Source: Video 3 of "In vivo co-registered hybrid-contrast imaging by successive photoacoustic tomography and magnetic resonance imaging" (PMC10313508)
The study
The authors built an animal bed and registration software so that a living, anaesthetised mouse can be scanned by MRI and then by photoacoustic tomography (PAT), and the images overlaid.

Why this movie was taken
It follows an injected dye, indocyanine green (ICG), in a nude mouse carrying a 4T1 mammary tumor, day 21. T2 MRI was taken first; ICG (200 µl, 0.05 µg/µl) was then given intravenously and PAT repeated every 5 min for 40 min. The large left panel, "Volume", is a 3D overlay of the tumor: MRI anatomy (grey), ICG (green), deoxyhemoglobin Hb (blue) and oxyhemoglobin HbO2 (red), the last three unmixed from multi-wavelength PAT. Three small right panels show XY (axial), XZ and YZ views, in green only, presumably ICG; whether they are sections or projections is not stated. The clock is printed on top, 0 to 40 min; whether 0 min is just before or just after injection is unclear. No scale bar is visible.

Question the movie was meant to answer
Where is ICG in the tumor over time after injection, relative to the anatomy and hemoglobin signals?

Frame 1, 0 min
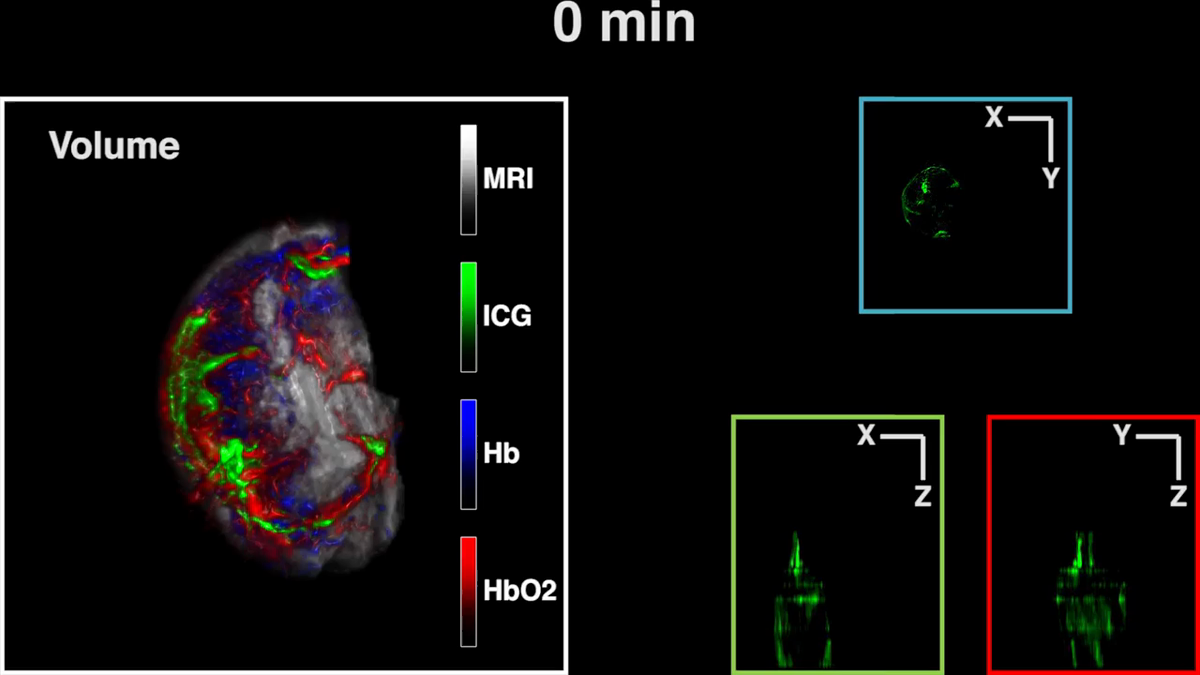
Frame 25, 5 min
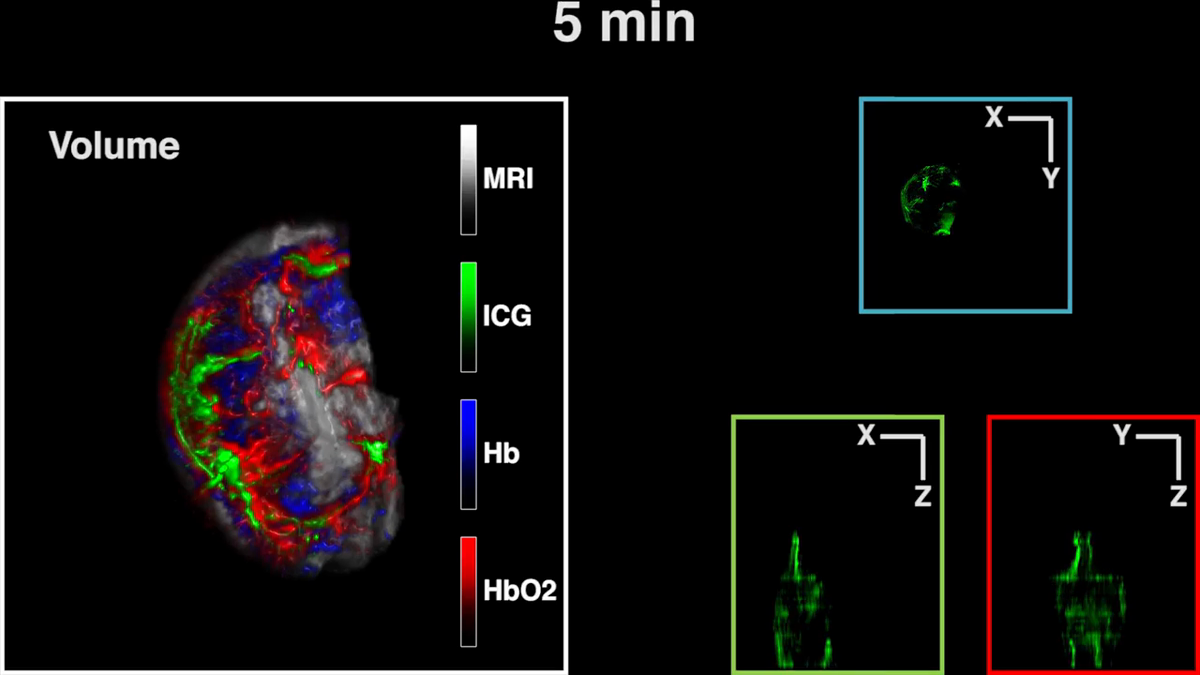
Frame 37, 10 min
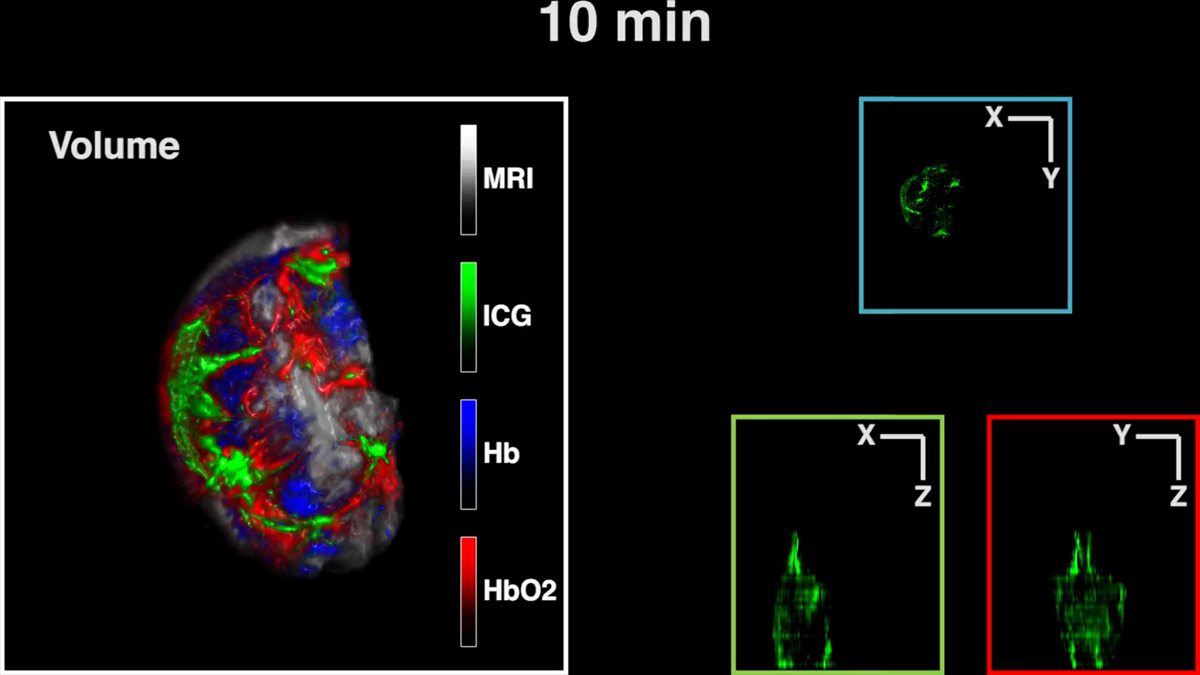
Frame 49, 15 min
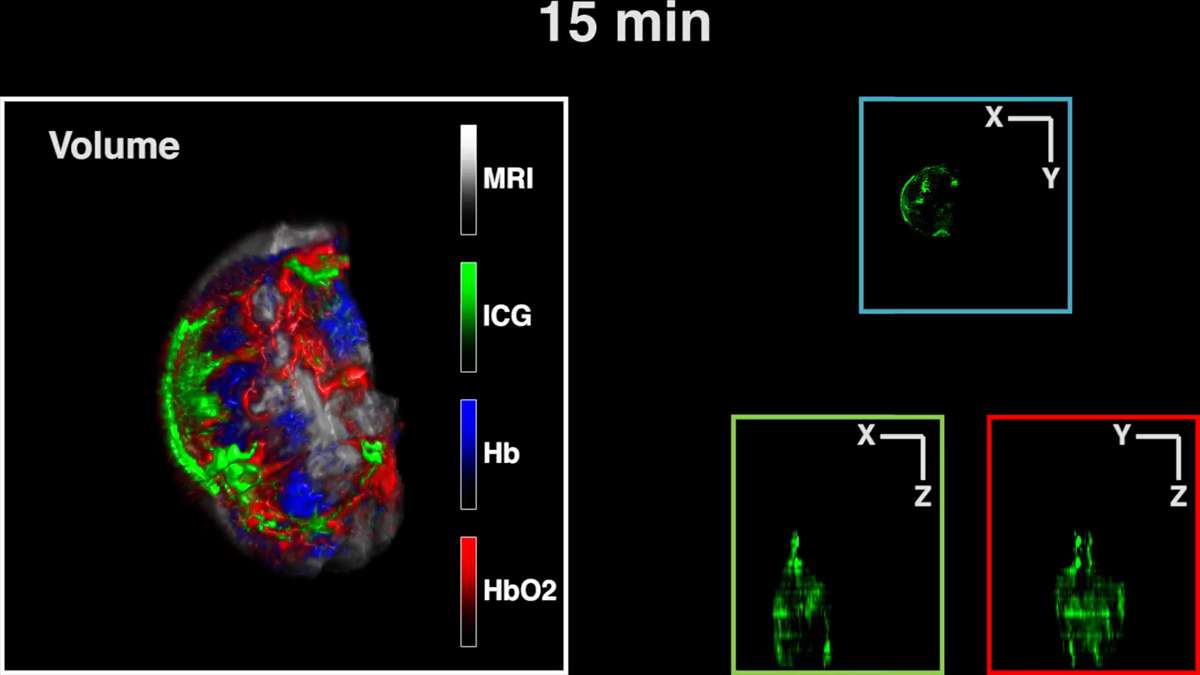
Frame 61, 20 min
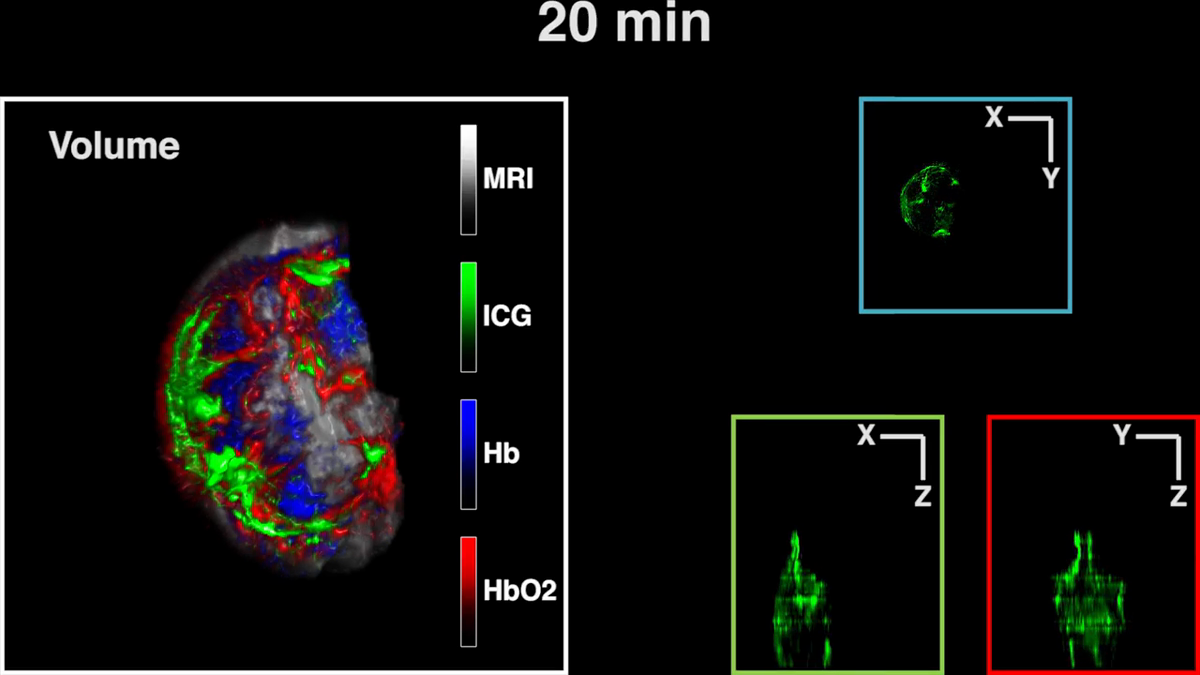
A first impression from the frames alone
Tumor ICG rises slowly to about 30 min, then partly falls. Seen: displayed ICG in the overlay rises at every scan to about 2.7 times its 0 min level at 30 min, then falls by about a quarter at 40 min, while HbO2 stays nearly level after 5 min. Known: the liver usually clears ICG from mouse plasma within minutes, so an intravascular signal should peak early. Inference: albumin-bound dye may leak into peripheral tissue faster than it drains, then partly clear. Dye-specific scaling, slow delivery of the injection, or time-varying unmixing could give the same curve. No 25 or 35 min scan is shown, so the true peak could lie on either side of 30 min.

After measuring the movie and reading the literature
Tumor dye signal climbs, plateaus, then falls
In one mouse, the total computed signal for an injected dye at the edge of a tumor rises to a plateau at 20 to 30 minutes and is lower at 40 minutes, a curve the authors already plotted and one the movie cannot tie to leaky vessels.

The tumor carries its dye signal at the rim. Does that signal climb to about 30 min and then fall, and does this mean dye leaking from vessels?

What would decide the second question is missing: there is no preinjection scan, plasma curve, saline control, raw spectrum or second ICG mouse. Neither of the other two movies contains ICG.

The summed curve is there, in one mouse and seven scans. Displayed ICG in the overlay goes 1.00, 1.18, 1.81, 2.29, 2.63, 2.73, 2.08 from 0 to 40 min, while HbO2 is nearly level after 5 min. Totals are highest at 30 min and lower at 40 in 4 of 4 displays, rising at every step in 3 of 4. MRI-only tissue keeps its grey level, so the picture was not simply brightened.

It is not a uniform curve. Only 13 of 44 tiles of the overlay peak at 30 min, 33 of 44 are lower at 40, and 1 of 44 rises at every step. One patch is brightest at 40 min. Pixels already green at 0 min do not end brighter, so much of the 2.7-fold rise is spread of displayed area; the authors' boundary trace rises 39%. 20 and 30 min form a plateau.

The authors already report this: a boundary rise to 20 min, then a slow fall, with Fig. 5b showing the plateau and drop. It is not new.

The cause is untested. ICG had a blood half-life near 1.5 min in mouse, and in another mouse tumor its signal peaked within 30 s, though dye did leak there. A 20-30 min rise is slow by comparison. Leakage and retention could explain it; so could slow arrival through a long tail-vein tube or imperfect separation of ICG from haemoglobin, since Hb also rises and falls. Fig. 1d and the Methods differ on when dye is given.

One caution: by eye, Fig. 5a panels labelled 10-40 min match the movie's 5-30 min, and its 5 min panel has the haemoglobin pattern of the movie's 40 min. The movie's own 5 min XY view shows a patch its overlay lacks. If the figure were right, the late fall would vanish. But the movie order is the smoothest of 720, the figure's ranks 124th, and Fig. 5b agrees with the movie. I infer mislabelled figure panels.

Conclusion: real summed display curve, already published, mechanism undetermined, low interest.

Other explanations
(1) Slow or late injection (about 20%, within the dye-kinetics share). For: dye was given through a long PE10 tail-vein tube from outside the chamber; rate and dead volume unstated. Fig. 1d instead draws injection before loading, so 0 min is not firmly defined. Against: authors say signal appeared almost immediately. Untested.
(2) Unmixing cross-talk, fluence or animal drift (about 25%). For: linear five-wavelength unmixing; green at 0 min that does not brighten; displayed Hb also rises then falls (0.47 to 0.91 to 0.75 million); local curves disagree. Against: HbO2 level after 5 min; Fig. 5b centre nearly flat. Untested without raw spectra.
(3) Display threshold or opacity (about 5% as sole cause). For: fold change depends on threshold; 2.7x here against 1.39x in Fig. 5b. Against: MRI-only grey stable; same shape in Fig. 5b.
(4) Wrong time labels (about 5% that the late fall is a label error). For: by eye, 5 Fig. 5a panels (10, 15, 20, 30, 40 min) match the movie's 5, 10, 15, 20, 30 min, and Fig. 5a's 5 min panel has the haemoglobin pattern of the movie's 40 min; the movie's XY at 5 min shows a bright patch missing from its 5 min Volume. Against: for Hb plus HbO2 the movie order is the smoothest of 720 and the figure's ranks 124th; Fig. 5b agrees with the movie.

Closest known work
Nearest is the source, PMC10313508 (opened): same mouse, same curve; it names 20 rather than 30 min as the peak. Nothing is left as new in the curve itself. PMC5909364 (opened, passages): free ICG photoacoustics in mouse LLC tumors with extravasation on CD31 sections; differs in peaking by about 30 s, then declining. PMC3266258 (opened, passages): mouse ICG at the same five wavelengths, blood half-life 1 min 32 s; no tumor. PMC10000786 (opened, passages): ICG fluorescence kinetics in breast xenografts in rats. PMC10820658 (opened, passages): ICG liposomes in 4T1; notes limited blood residence of free ICG. PMC10344470 (search opening only): ICG leakage modelling in mouse pancreatic xenografts.

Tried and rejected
Global rescaling: rejected as sole cause, MRI-only pixels stable. Scrambled scan order: movie order is best of 720. Uniform local rise to 30 min: rejected, 1 of 44, 4 of 19 and 1 of 21 tiles rise at every step. XY-to-Volume matching: first fit was cropped and discarded; the second fit is modest (0.66), and only some time points pair best with themselves, so a sync fault is suggestive only. Fig. 5a comparison is by eye because scripts could not reach figure files.

